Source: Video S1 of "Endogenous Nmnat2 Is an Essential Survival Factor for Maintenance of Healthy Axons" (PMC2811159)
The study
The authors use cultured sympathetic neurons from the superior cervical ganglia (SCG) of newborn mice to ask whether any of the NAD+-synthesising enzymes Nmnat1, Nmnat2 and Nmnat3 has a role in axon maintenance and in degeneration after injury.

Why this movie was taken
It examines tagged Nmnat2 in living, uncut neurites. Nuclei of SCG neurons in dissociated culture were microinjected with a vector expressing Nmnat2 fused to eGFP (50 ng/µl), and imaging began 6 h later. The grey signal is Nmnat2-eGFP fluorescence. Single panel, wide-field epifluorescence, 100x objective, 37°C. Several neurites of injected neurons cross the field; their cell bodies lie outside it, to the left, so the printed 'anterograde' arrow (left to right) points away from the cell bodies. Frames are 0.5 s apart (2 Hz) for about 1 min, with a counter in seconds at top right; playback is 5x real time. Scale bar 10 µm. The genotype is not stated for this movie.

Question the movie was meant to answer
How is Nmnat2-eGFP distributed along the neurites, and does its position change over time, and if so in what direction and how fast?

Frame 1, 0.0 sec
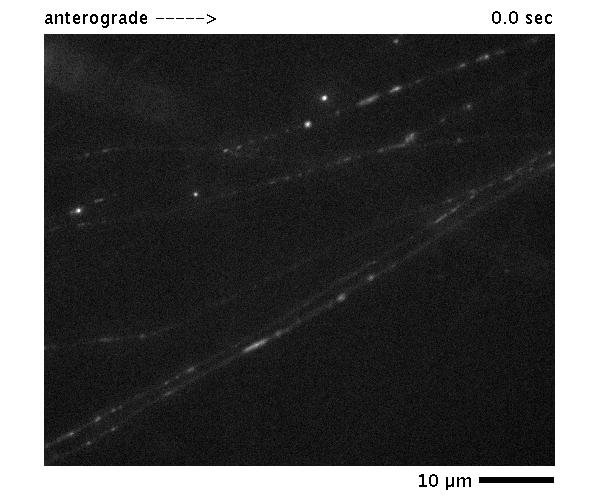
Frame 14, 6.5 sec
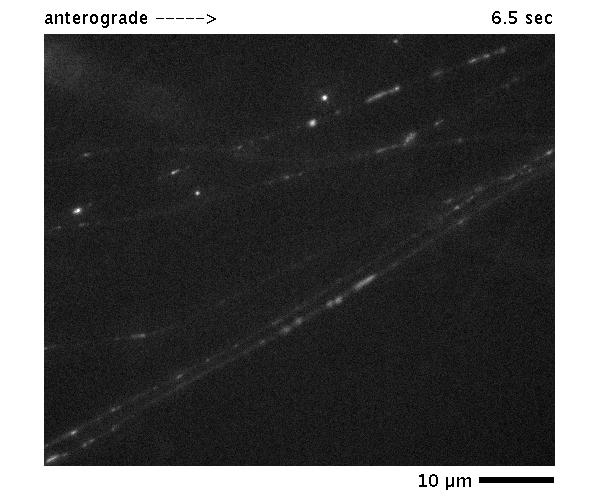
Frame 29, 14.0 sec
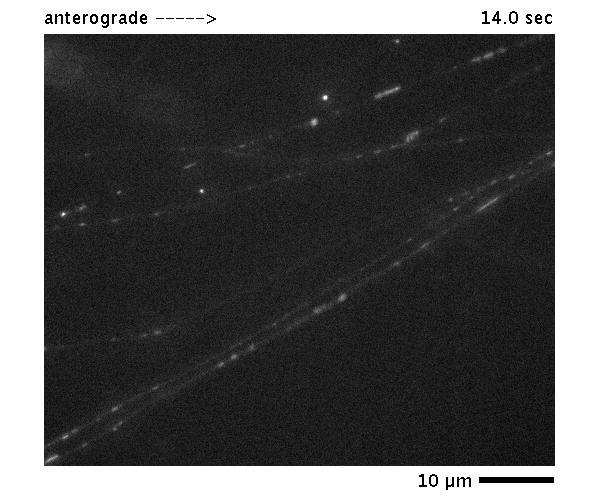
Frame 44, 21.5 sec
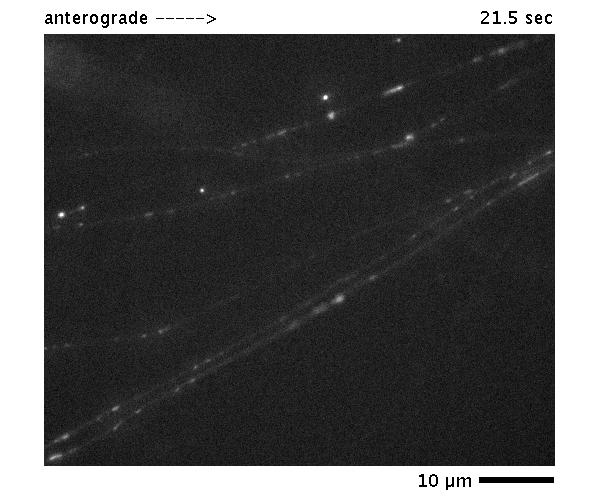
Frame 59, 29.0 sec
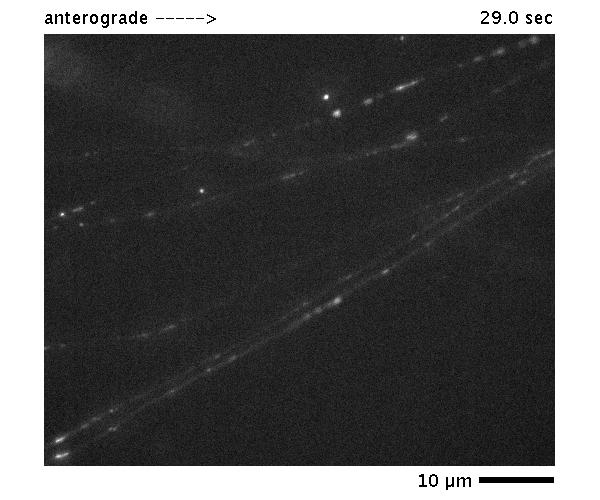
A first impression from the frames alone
A roughly 3 µm rod of Nmnat2-eGFP glides outward at about 0.2 µm/s all minute, while other carriers in the same neurite move about ten times faster. Seen: the rod stays straight and about the same length, advances about 11 µm in total without a clear reversal, passes a parked punctum, and is overtaken and crossed by faster carriers. Established: vesicular fast transport usually runs near 1-3 µm/s with pauses, and slow-component cargo gets its low average from brief fast runs and long pauses, so a near-continuous slow glide is unusual for either. Inference: the rod may be dragged by a mixed motor team, may ride on a sliding microtubule, or may be a different membrane such as a Golgi-derived tubule or ER element. A mitochondrion would match in size and speed but would be an unexpected home for Nmnat2. The equally long carrier in the lower bundle runs at 2.5 µm/s, so length alone does not set the speed.

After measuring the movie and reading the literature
Long Nmnat2 rods creep, and one also sprints
In one movie, both clearly rod-shaped carriers of the axon-survival enzyme Nmnat2 (2 of 2, about 3 micrometres long) crept outward at 0.1-0.2 micrometres per second, one for the whole minute; the other (1 of 2) ran at 2.6, crept for about ten seconds, then ran again, while keeping its length through the measured run and creep.

What could not be tested comes first: this movie has one colour, two frames a second and no companion movie, so neither the identity of the rods nor the cause of their slow motion is shown.

Nmnat2 must be carried from the cell body to keep the axon alive, and the source paper describes that delivery as fast transport of particles. Most particles here fit. Two are different: a search of the field found two long-lived, straight moving rods about 3 µm long.

The upper rod travels outward for the whole minute. Its two ends advance equally, about 11 µm, at a mean 0.19 µm/s, with 4-s speeds of 0.06-0.32 µm/s, a near-stall at 40-44 s and no fast run. Other carriers in that neurite run outward at 1.5-2.6 µm/s and back at about 1.6. Drift and axon stretch fail as explanations: a spot off the neurite and a parked punctum shift only 0.2-0.4 µm. As the rod passes the punctum brightness nearly adds and then returns, so vesicles swapping places did not make it.

Two measurements go against a simple reading. The rod's edges scatter about twice as much as a parked edge, so small steps remain possible; and it loses about a third of its brightness while the punctum does not, which bleaching alone would not give.

The second rod, in the lower axon, runs at 2.57 µm/s, drops at 16 s to 0.105 µm/s at the same length, and leaves at about 1.7 µm/s after 26 s. Its length is not blur. So slow gliding occurs in 2 of 2 rods, fast running in 1 of 2. It is a state a rod can enter and need not mark a separate organelle. The second rod also outruns the reported mitochondrial maximum of about 1.6 µm/s; the upper rod never does.

I infer an elongated post-Golgi carrier whose motors are opposed, weakly engaged or tethered. Moving Nmnat2 was later found with Golgi and synaptic-vesicle markers and not mitochondria. A rare mitochondrion or a tight vesicle train remains possible for the upper rod.

The passages read give only pooled speeds; Figure 7D plots the bottom axon, including the second rod's first seconds but not its slow phase. Tubulo-vesicular axonal carriers at 0.1-0.7 µm/s with pauses are known for BACE1; Nmnat2 carriers are called vesicular. What is left as new is the cargo and the same-length change of speed, from one rod in one movie of overexpressed protein. The test is two-colour imaging of such rods with TGN and mitochondrial markers at 10 Hz or faster.

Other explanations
1. Mitochondrion carrying overexpressed Nmnat2-eGFP (about 17%). For: size, slow speed, anterograde bias; SCG mitochondria are 'mainly tubular'. Against: no significant co-migration of moving Nmnat2 with mitochondria; only 2 rods seen; the second rod's 2.57 µm/s exceeds the reported mitochondrial maximal velocity, 1.63±0.06 µm/s. That last point covers the second rod only, and bulk co-migration scoring could miss a rare slow rod.
2. Tight train of vesicles moving together (about 12%). For: uneven brightness along the rod and the loss of a third of its signal, as if members left. Against: near-fixed length, both ends equal.
3. Rod carried on a sliding microtubule or other slow cytoskeletal passenger (about 8%). For: straight, slow. Against: neighbouring puncta do not move; the second rod is too fast. Not testable without tubulin.
4. ER element, endosome or autophagic body (about 7%). Not testable; ERGIC co-migration only partial, lysosomal not significant.
5. Drift, axon stretch, motion blur, or vesicles passing through one another (about 1%): tested and rejected. Moving dots 0.9-1.5 µm (one 2.6 fit) against parked about 1.0 µm; the second rod keeps its length when it slows.

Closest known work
NEAREST: PMC4031619 (opened in passages). BACE1-YFP in axons: tubulo-vesicular carriers alternating movement and pausing, 0.1-0.7 µm/s in slices, mean about 0.56 µm/s in cultured hippocampal neurons. Same: elongated membrane carriers at speeds covering this one. Left as new: the cargo (Nmnat2), and a rod of measured constant length followed through a minute's creep, plus one seen to change between fast and slow.
PMC3627647 (opened in passages): same cargo and cells; TGN and synaptic-vesicle co-migration, none with mitochondria; no rods or slow glide in the passages read.
PMC5132087 (opened in passages): SCG neurons; NMNAT2 'vesicular', average 1.21, maximal 1.87 µm/s; BACE1 'vesicular (tubular has been observed)'; mitochondria 'mainly tubular', 0.93 µm/s. No tubular NMNAT2.
PMC4239634 (opened in passages): NMNAT2 on Golgi-derived vesicles; no rods in the passages read.
PMC10823734 (opened in passages): NMNAT2 velocities like APP and SNAP25 vesicles; no rods in the passages read.
PMC4893161 (abstract only): dynein moved down axons at slow transport speeds; a protein, not a rod.
Older papers on tubulovesicular axonal carriers (about 1998-2000), recalled, were searched for but not found; they could reduce the novelty further.

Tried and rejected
A free rod-plus-punctum fit lost the rod during overlap (24-34 s) and crossings. A first edge tracker locked on the punctum, so its 12-33 s edges were not used. Half-maximum following failed late, with negative lengths and false 1 µm/s values; discarded. The fixed-length template is smoothed and so cannot show small steps; the unsmoothed edge test was added and shows more scatter than a parked edge, so my earlier limit of 0.1-0.2 µm on hidden steps was too strict and is withdrawn. No synthetic stepping control was run. A check frame differences are invalid (integer wrap). Drift, bulk axon movement, vesicle interpenetration, motion blur and simple bleaching were tested and rejected.

